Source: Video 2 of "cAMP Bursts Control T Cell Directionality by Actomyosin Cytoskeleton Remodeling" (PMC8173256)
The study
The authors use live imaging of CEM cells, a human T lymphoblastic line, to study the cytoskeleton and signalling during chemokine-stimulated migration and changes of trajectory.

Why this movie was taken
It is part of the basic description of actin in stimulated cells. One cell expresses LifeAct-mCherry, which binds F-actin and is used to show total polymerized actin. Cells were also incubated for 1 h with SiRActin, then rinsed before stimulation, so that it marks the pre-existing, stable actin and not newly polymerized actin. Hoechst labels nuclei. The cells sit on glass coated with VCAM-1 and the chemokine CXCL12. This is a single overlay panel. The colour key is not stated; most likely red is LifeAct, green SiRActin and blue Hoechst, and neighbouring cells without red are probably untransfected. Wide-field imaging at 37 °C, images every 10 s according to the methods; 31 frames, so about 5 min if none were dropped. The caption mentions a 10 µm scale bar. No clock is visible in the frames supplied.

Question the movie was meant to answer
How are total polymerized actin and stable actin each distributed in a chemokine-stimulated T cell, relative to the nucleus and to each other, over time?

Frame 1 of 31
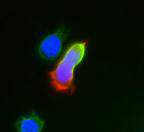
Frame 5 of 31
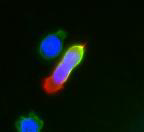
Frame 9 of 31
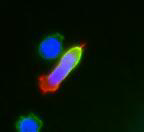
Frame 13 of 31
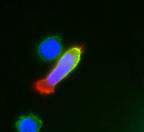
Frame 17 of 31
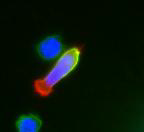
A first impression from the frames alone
A bright patch carrying both probes appears where protrusion collapsed, then seems to shift rearward along the flank. As the front corner collapses, a LifeAct-rich spot appears beside the nuclear tip (frame 4), becomes a streak bright in both probes along the flank (frame 5), lies nearer the nuclear waist in frame 6, and fades by frames 7-8. This shift is more than the forward motion of the cell body seems to explain, so it could be rearward cortical flow carrying condensed actin toward the SiRActin cup. It would suggest how a collapsed protrusion feeds the stable rear cortex. The streak also sits at the concave waist, so a moving curvature maximum or edge-on cortex seen over the Hoechst signal could look the same.

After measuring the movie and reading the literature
Two separate actin patches, not one moving patch
In the single event filmed, when one front corner of a migrating T cell folds in, an actin spot flashes and fades in place while a separate bright line at the cell's waist brightens a little later, so the apparent backward movement is better described as two fixed features than as one moving patch.

As the T cell advances toward the lower left, the front corner away from its neighbour folds in during frames 2-5. Is actin from that corner then carried backward along the flank toward the stable rear cortex? This rests on one event in one cell. The deciding tests, raw channels at 1-2 s or photo-marked actin, cannot be run here.

Both bright features are there. In frame 4 a LifeAct-rich spot sits beside the nuclear tip, the brightest right-flank red value of the movie. In frames 5-6 a thin line is bright along the waist. Travel between them is not supported. The spot rises and fades at one place on the glass, 157, 185, 220, 185, 162 over frames 2-6. The waist already carries a SiRActin bump in frame 1, and in frame 4 bump and spot coexist about 10 px apart. After brightening, the line stays put or drifts slightly forward. Two fixed peaks explain 87% of the red and 93% of the green change; a moving peak explains 62% and 77%, a jumping peak 67% and 77%. Artificial moving and static ridges were both read correctly.

Some measurements go the other way. Red peaks in order along the flank, corner at frame 4, gap at 5, waist at 5-6, a stronger gradient than in any of 16 later windows, although SiRActin does not stand out from its own windows (3 of 16). In frame 5 the entire stretch is raised in both colours. Two fixed features peaking at different times would look the same, as would brief brightening of the whole flank. Relative to the advancing nucleus the line does shift back about 2 px.

Colour is uncertain too. The file stores it at half resolution; at that resolution SiRActin gains and LifeAct hardly does. Compression can invent a red line, but a weaker one than seen, so some LifeAct there is possible.

My reading is protrusion actin bunching and dimming in place, plus brightening of an existing stable-actin edge. What brightens it is untested: local contraction, edge-on cortex or focus. The narrowest waist point also moves forward, but farther than the bump.

In 2 of 2 other movies measured, stable actin at the neck ends up at the collapsing front, not the rear. The paper reports that for retraction, and its Fig 1A shows stable actin already lining this flank; Fig S2 images could not be opened. Known T cell actin flow is 17-71 nm/s; this step would need about 400 nm/s on an inferred pixel size. A hidden burst cannot be excluded, but little requires it.

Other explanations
A. Rearward cortical flow from corner to waist (about 8%). For: red timing order and the filled gap in frame 5. Against: older waist bump, no rearward lab motion in frames 5-8, moving-peak fits poor. The one step is about 9 px in 10 s, roughly 0.4 um/s at about 0.45 um/px (inferred from nuclear size and the Fig 1A axis; the drawn bar disagrees), against 17-71 nm/s leading-edge flow in Jurkat T cells.
B. Curvature maximum or edge-on cortex causes the waist brightening (about 40%, a cause within the best explanation). For: the narrowest flank point moves forward, u 6.5 to -2 over frames 1-6, as does the green bump. Against: the distances differ (8.5 px versus about 3 px), they are 5.5 px apart in frame 1, and the streak is brightest when the waist is shallower.
C. Brief contraction or actomyosin recruitment along the whole flank as the corner collapses (about 40%, a cause within the best explanation). For: the raised stretch u -14..-2 in frame 5; neck SiRActin in Movies 3 and 4, with MyH9 in Movie 4. Against: no myosin channel here, 1 event.
D. Compression leak adds to the red in the streak (about 60% that it contributes). For: checks. Against: measured red exceeds the synthetic leak, and leak nearly vanishes at high quality.
B, C and D may act together.

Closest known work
Nearest: PMC8173256 (source, opened). Same: stable actin brightens during protrusion collapse. Differs: it gathers at the retracting front; no flank transport is claimed. Left as new: nothing established, only a one-event description of flank brightening.
PMC5725580 (opened, passages): retrograde actin flow in migrating Jurkat T cells, 17 nm/s on ICAM-1, 34 mixed, 71 on anti-CD43. Same: rearward actin flow in a migrating T line. Differs: leading edge by SIM, no collapsed protrusion.
PMC7028084 (opened, keyword passages): T cell cortex and Arp2/3; passages shown held nothing on rearward transport after collapse.
PMC9473612, PMC8253594, PMC12849310 (abstract openings only, not opened): cortical flows in germ cells, leader blebs and Dictyostelium.

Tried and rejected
Flank kymographs in red, green and luma, in lab and nuclear coordinates: no translating ridge. Moving-peak and jumping-peak models: worse than two static peaks. Peak-time gradient with later windows and left flank as nulls: positive in red and luma, not green; reported as counter-evidence. Cr block coefficients: block origin uncertain, not used. Frame checks: no duplicate frames; red 1 saturated pixel in frame 5, green up to 5 pixels, Hoechst heavily saturated; red mean within the cell mask 125-130 in frames 1-8, so no exposure step explains the spot. Movies 3 and 4: signal gathers at the front. My earlier wording that there were no intermediate positions was too strong: no separate moving peak, but frame 5 is raised throughout.

